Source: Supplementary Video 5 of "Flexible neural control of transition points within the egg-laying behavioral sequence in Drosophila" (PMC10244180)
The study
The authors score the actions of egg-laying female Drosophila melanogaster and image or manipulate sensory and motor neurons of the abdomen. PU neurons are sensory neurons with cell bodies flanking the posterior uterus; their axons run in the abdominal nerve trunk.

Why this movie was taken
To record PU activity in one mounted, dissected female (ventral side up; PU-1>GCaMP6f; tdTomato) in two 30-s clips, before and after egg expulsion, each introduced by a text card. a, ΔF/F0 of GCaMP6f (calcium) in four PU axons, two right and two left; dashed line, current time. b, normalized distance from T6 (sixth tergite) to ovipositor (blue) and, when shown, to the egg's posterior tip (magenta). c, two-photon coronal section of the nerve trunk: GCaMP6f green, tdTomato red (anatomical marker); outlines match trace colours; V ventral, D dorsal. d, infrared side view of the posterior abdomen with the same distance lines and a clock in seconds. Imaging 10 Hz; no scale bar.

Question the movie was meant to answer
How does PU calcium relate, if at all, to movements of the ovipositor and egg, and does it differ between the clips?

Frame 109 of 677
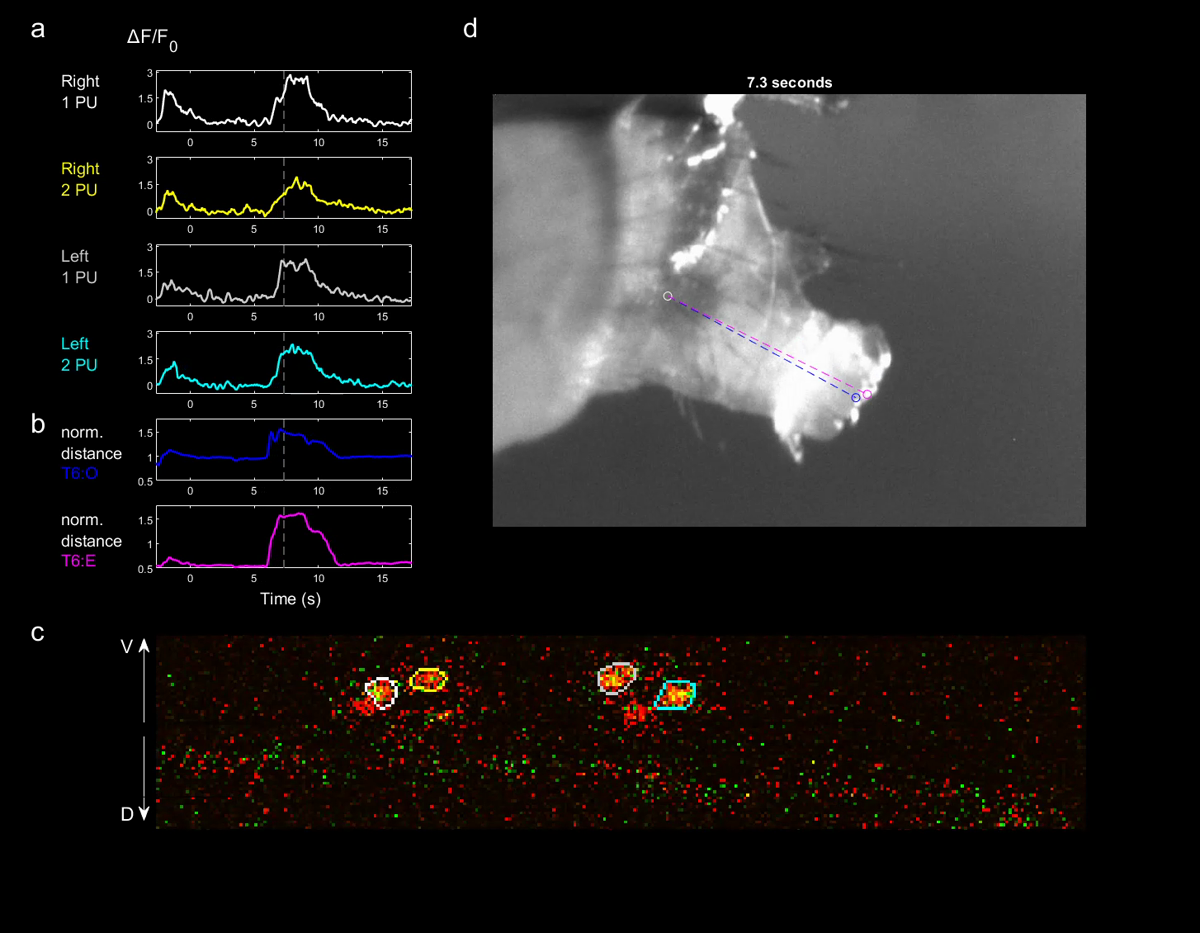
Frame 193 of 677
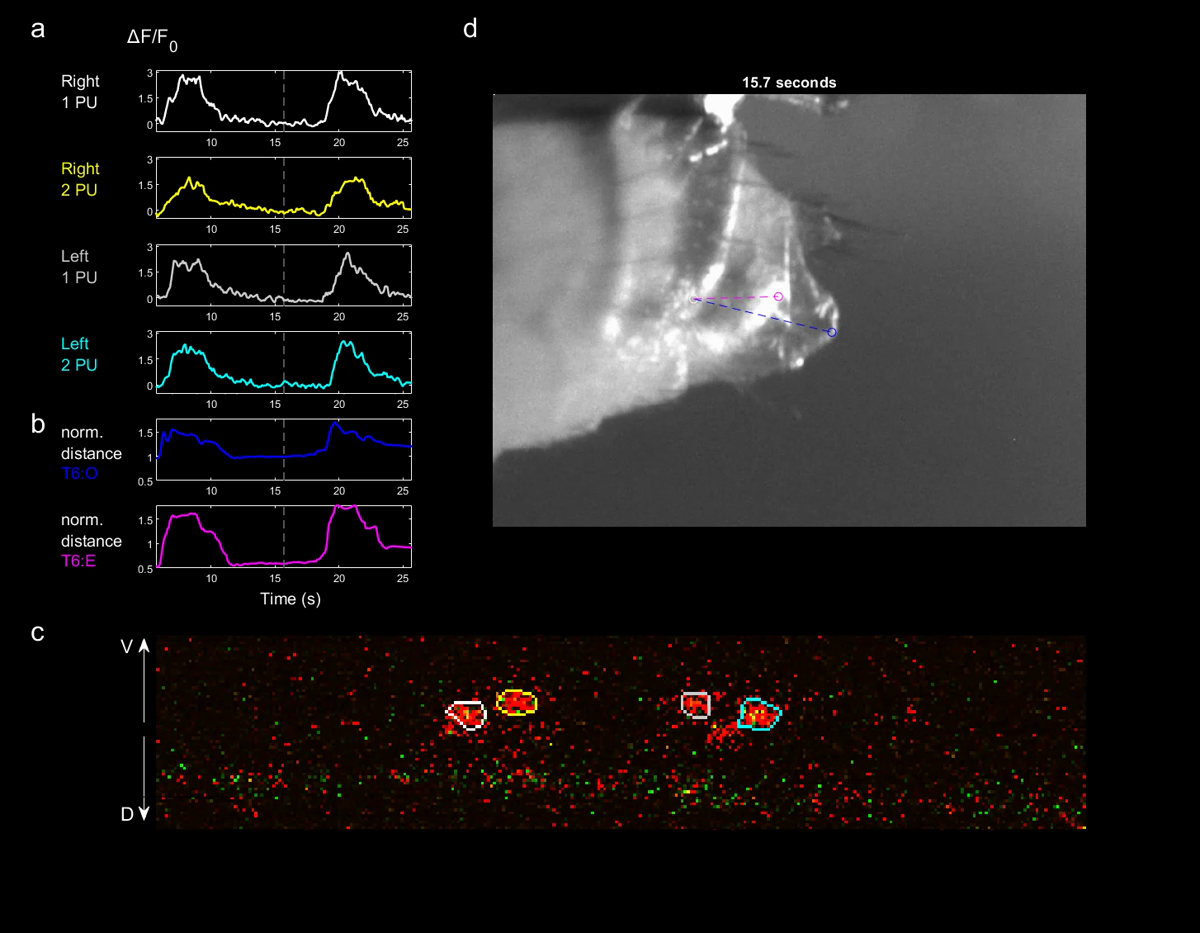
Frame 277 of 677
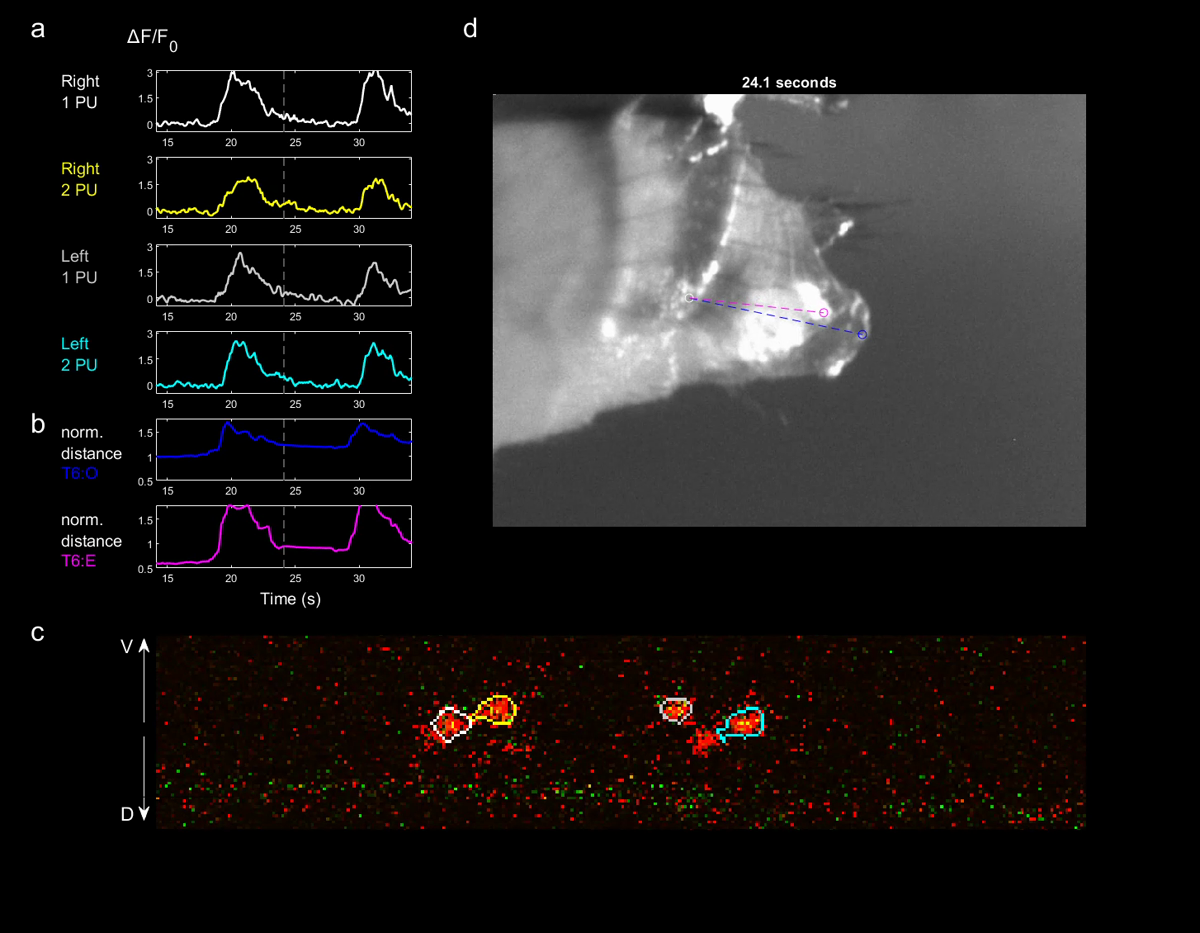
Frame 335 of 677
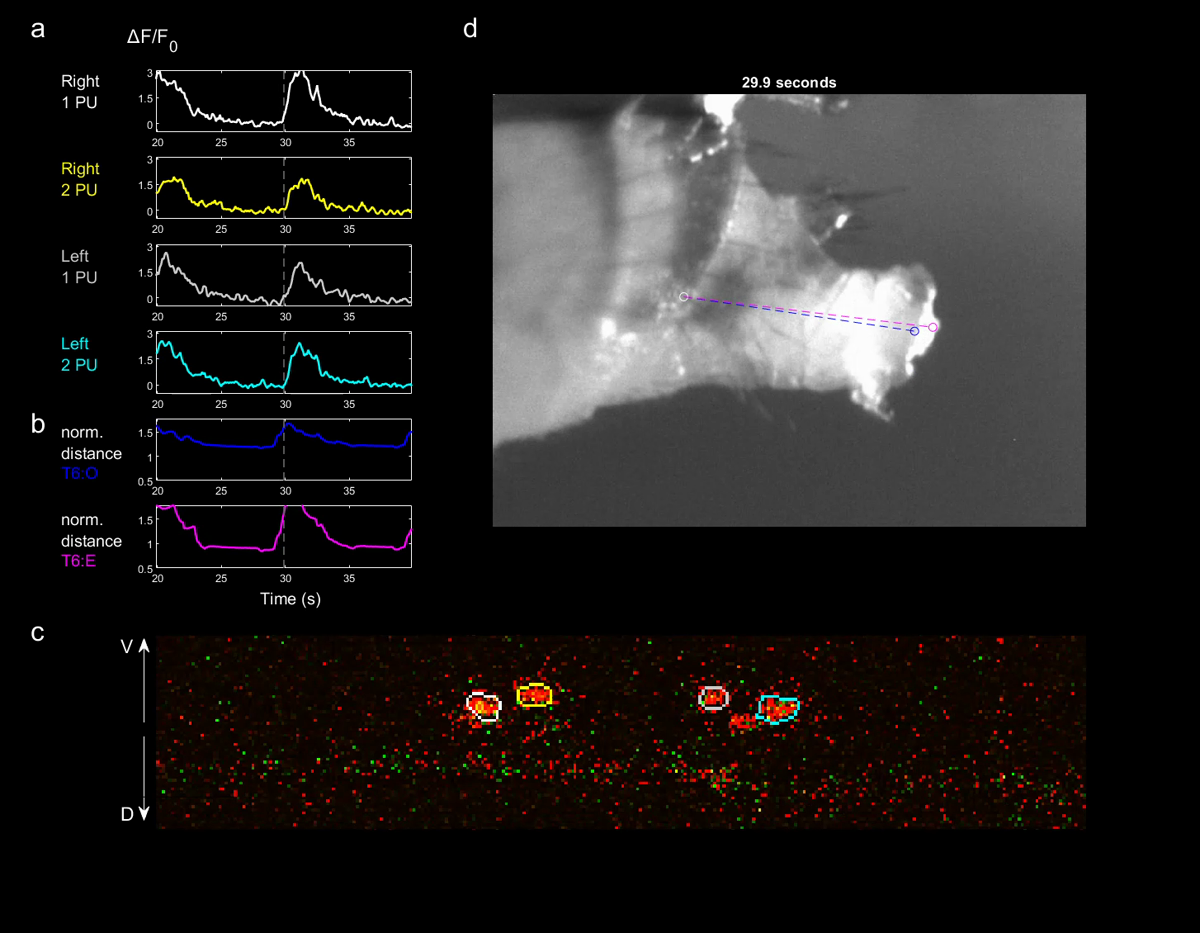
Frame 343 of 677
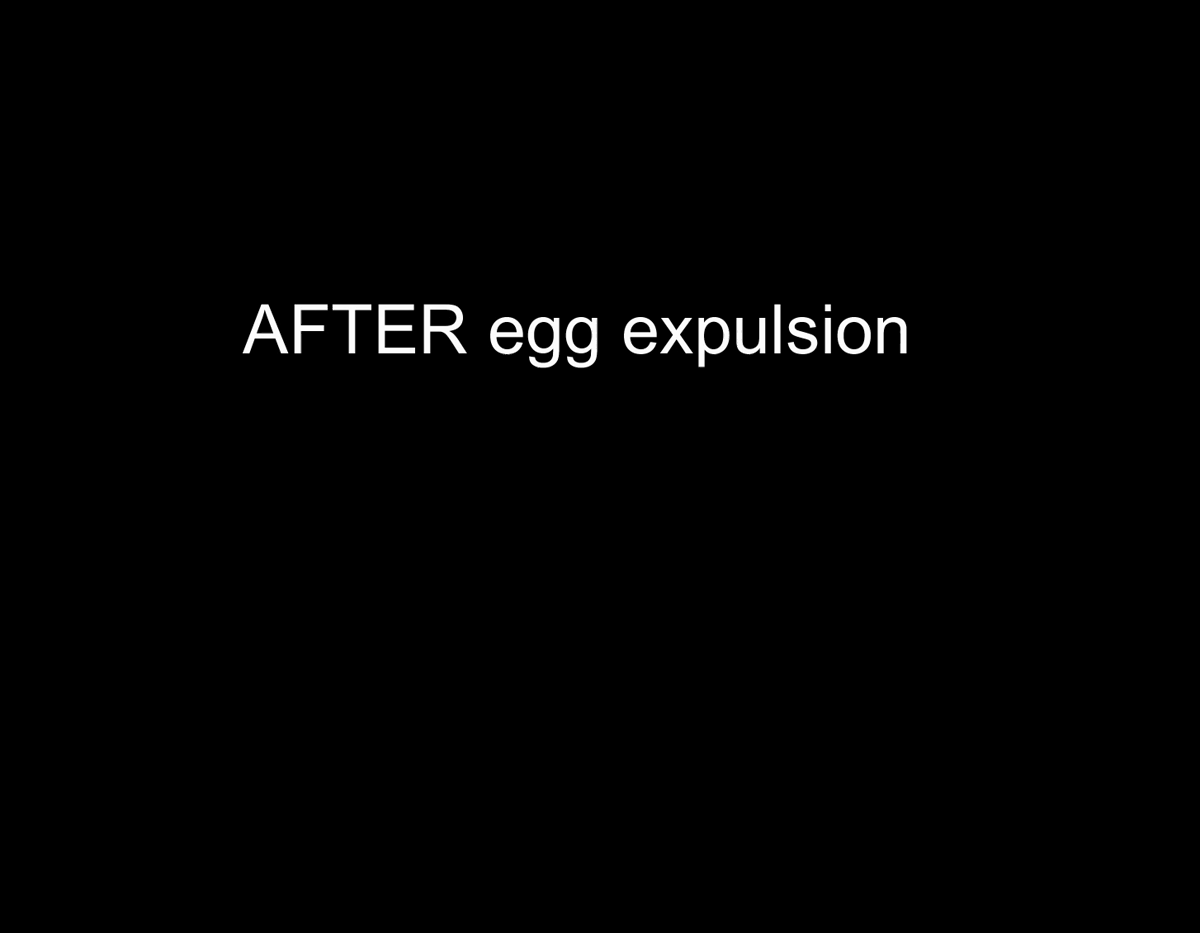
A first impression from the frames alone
The strongest egg-loaded pushes bend the ovipositor and draw T6 forward, a posture the length-matched empty extensions do not reproduce. The frames show that the first push is more than a lengthening. While T6-ovipositor distance is nearly constant or slightly falling, the T6-ovipositor line keeps rotating, by my estimate from about 7 degrees at rest to 14 (6.9 s), 28 (7.3 s) and nearly 40 (8.9 s), and T6 itself moves forward. The second push reaches about 25 degrees. PU calcium climbs and plateaus over the same seconds. After laying, extensions to 1.3-1.4 show about 7-11 degrees, with up to about 18 during retraction, and T6 hardly moves. The clips are therefore matched for the plotted length but not for bend or segment displacement. Inference: PU neurons could partly report bending or body-wall compression, or the egg could make the abdomen bend and the tract stretch together. The third push was only about 8 degrees when calcium was starting to rise, which argues against bending as the sole trigger.

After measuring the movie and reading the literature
Egg-loaded pushes tilt the abdomen more
In one fly, pushes with an egg tilted the tail end and slid its base forward more than empty pushes did, but in another recording the same kind of sensory neuron fired fully with almost no tilt, so the tilt is not needed for the signal, although a small added effect is not excluded.

The test that would settle this, tilting an empty abdomen by 30-40 degrees, is in no movie. Two measurements also favour a mechanical reading: in the first clip T6 shift correlates with calcium as well as egg position does (0.94 versus 0.89 without lag), and empty pushes show small rises in 3 of 4 and 2 of 4 axons, at most about 15% of the loaded response.

The posture is real in this movie. In 2 of 2 fully visible loaded pushes the abdomen extends, then tilts to 40 and 31 degrees as T6 slides forward 40 and 30 px; 0 of 2 empty extensions pass 20 degrees. Tissue flow without the overlay confirms the slide. Two parts of the claim fail: T6 does move in empty pushes (14-28 px, depending on baseline), and peak lengths are not matched (1.4 against 1.6-1.7). The third push is cut off at its onset.

The idea that PU neurons mainly report tilt is not supported. In Video 4, 2 of 2 loaded pushes raise calcium in 4 of 4 axons with the line within about 5 degrees of horizontal for the rise and peak. The incomplete one extends no further than an empty extension (1.36 against 1.40) and moves T6 only 4 px. In Video 4 tilt is negatively related to calcium; in Video 5's second push, calcium starts while tilt falls. Moderate tilt without an advancing egg raised 0 of 4 axons in each of two windows.

The authors' account, a response to the egg advancing into the ovipositor, fits best. It is not complete as a static position code: when the egg rests partly advanced at 25.5-29 s calcium is near baseline (0.01-0.02), although a smaller advance earlier raised all four axons. Adaptation, movement or force could explain this; none was tested.

What is seen is posture and calcium timing in two representative recordings. What is inferred is the driver; stretch and egg position cannot be separated, and traces were read from plots with unequal scales. The tilt may be passive and, with the fly ventral side up, is probably dorsalward, so it is not shown to be natural bending.

The source figures for this rig plot distances only; Fig. 5g already contains the counterexample. The nearest outside result is C. elegans uv1 cells activated by passing eggs. What is left as new is a minor control caveat: the empty pushes are mechanically weaker than the loaded ones.

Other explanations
R1, tilt is the main driver: about 2%. For: shared plateau in push 1 (r 0.80). Against: 2 of 2 Video 4 pushes without tilt; push 2 onset while tilt falls; 0 of 4 axons in both tilt-without-push windows.
R2, T6 shift or body-wall compression is the main driver: about 6%. For: best zero-lag correlate in clip 1 (0.94); small empty-push rises in 3 of 4 and 2 of 4 axons. Against: 4 px shift with full calcium in Video 4's incomplete push; 14-28 px shifts in empties give at most about 15% of the loaded response.
R3, a small mechanical component from extrusion, tilt or T6 shift added to egg advance: about 12%. The small empty-push rises allow it; motion or residual baseline effects could also give them.
R4, wall stretch or muscle force rather than egg advance itself: not separable here; stretch is a form of the best explanation.
R5, tracking or camera artefact of the tilt: below 3%; raw frames and overlay-removed flow show it.
R6, tilt is passive (load, gravity, mount) or muscular: untested. With the fly ventral side up it is probably dorsalward (inference), so it should not be equated with natural abdominal bending.

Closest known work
PMC10244180 (source, opened): same neurons and recordings; same main conclusion, egg progression, 'likely to be proprioceptive'. Left as new: only the tilt and T6-shift measurements, and the check that full calcium occurs without tilt.
PMC5142809 (opened, passages): C. elegans uv1 cells are deformed and show calcium transients as eggs pass the vulva. Same principle; different animal and cells.
PMC10713638 (opened, passages): cites Piezo neurons sensing oviduct contraction/distension; the passages returned show no PU imaging against posture.
PMC4425497 (abstract opening only): brain interneurons for ovipositor extension.
No search result related PU calcium to abdominal tilt; the search covers open titles and abstracts only.

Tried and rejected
Tilt as trigger: rejected by push 2 onset and Video 4. T6 immobility in empties: rejected. Tracking artefact: rejected. My first statement that empty pushes are at noise: corrected after the per-axon test. Simple static egg-position code: contradicted by the held egg at 25.5-29 s. Template matching: abandoned at search limits. Lag kernels of 0.5 and 1 s did not make tilt the best correlate in either movie.

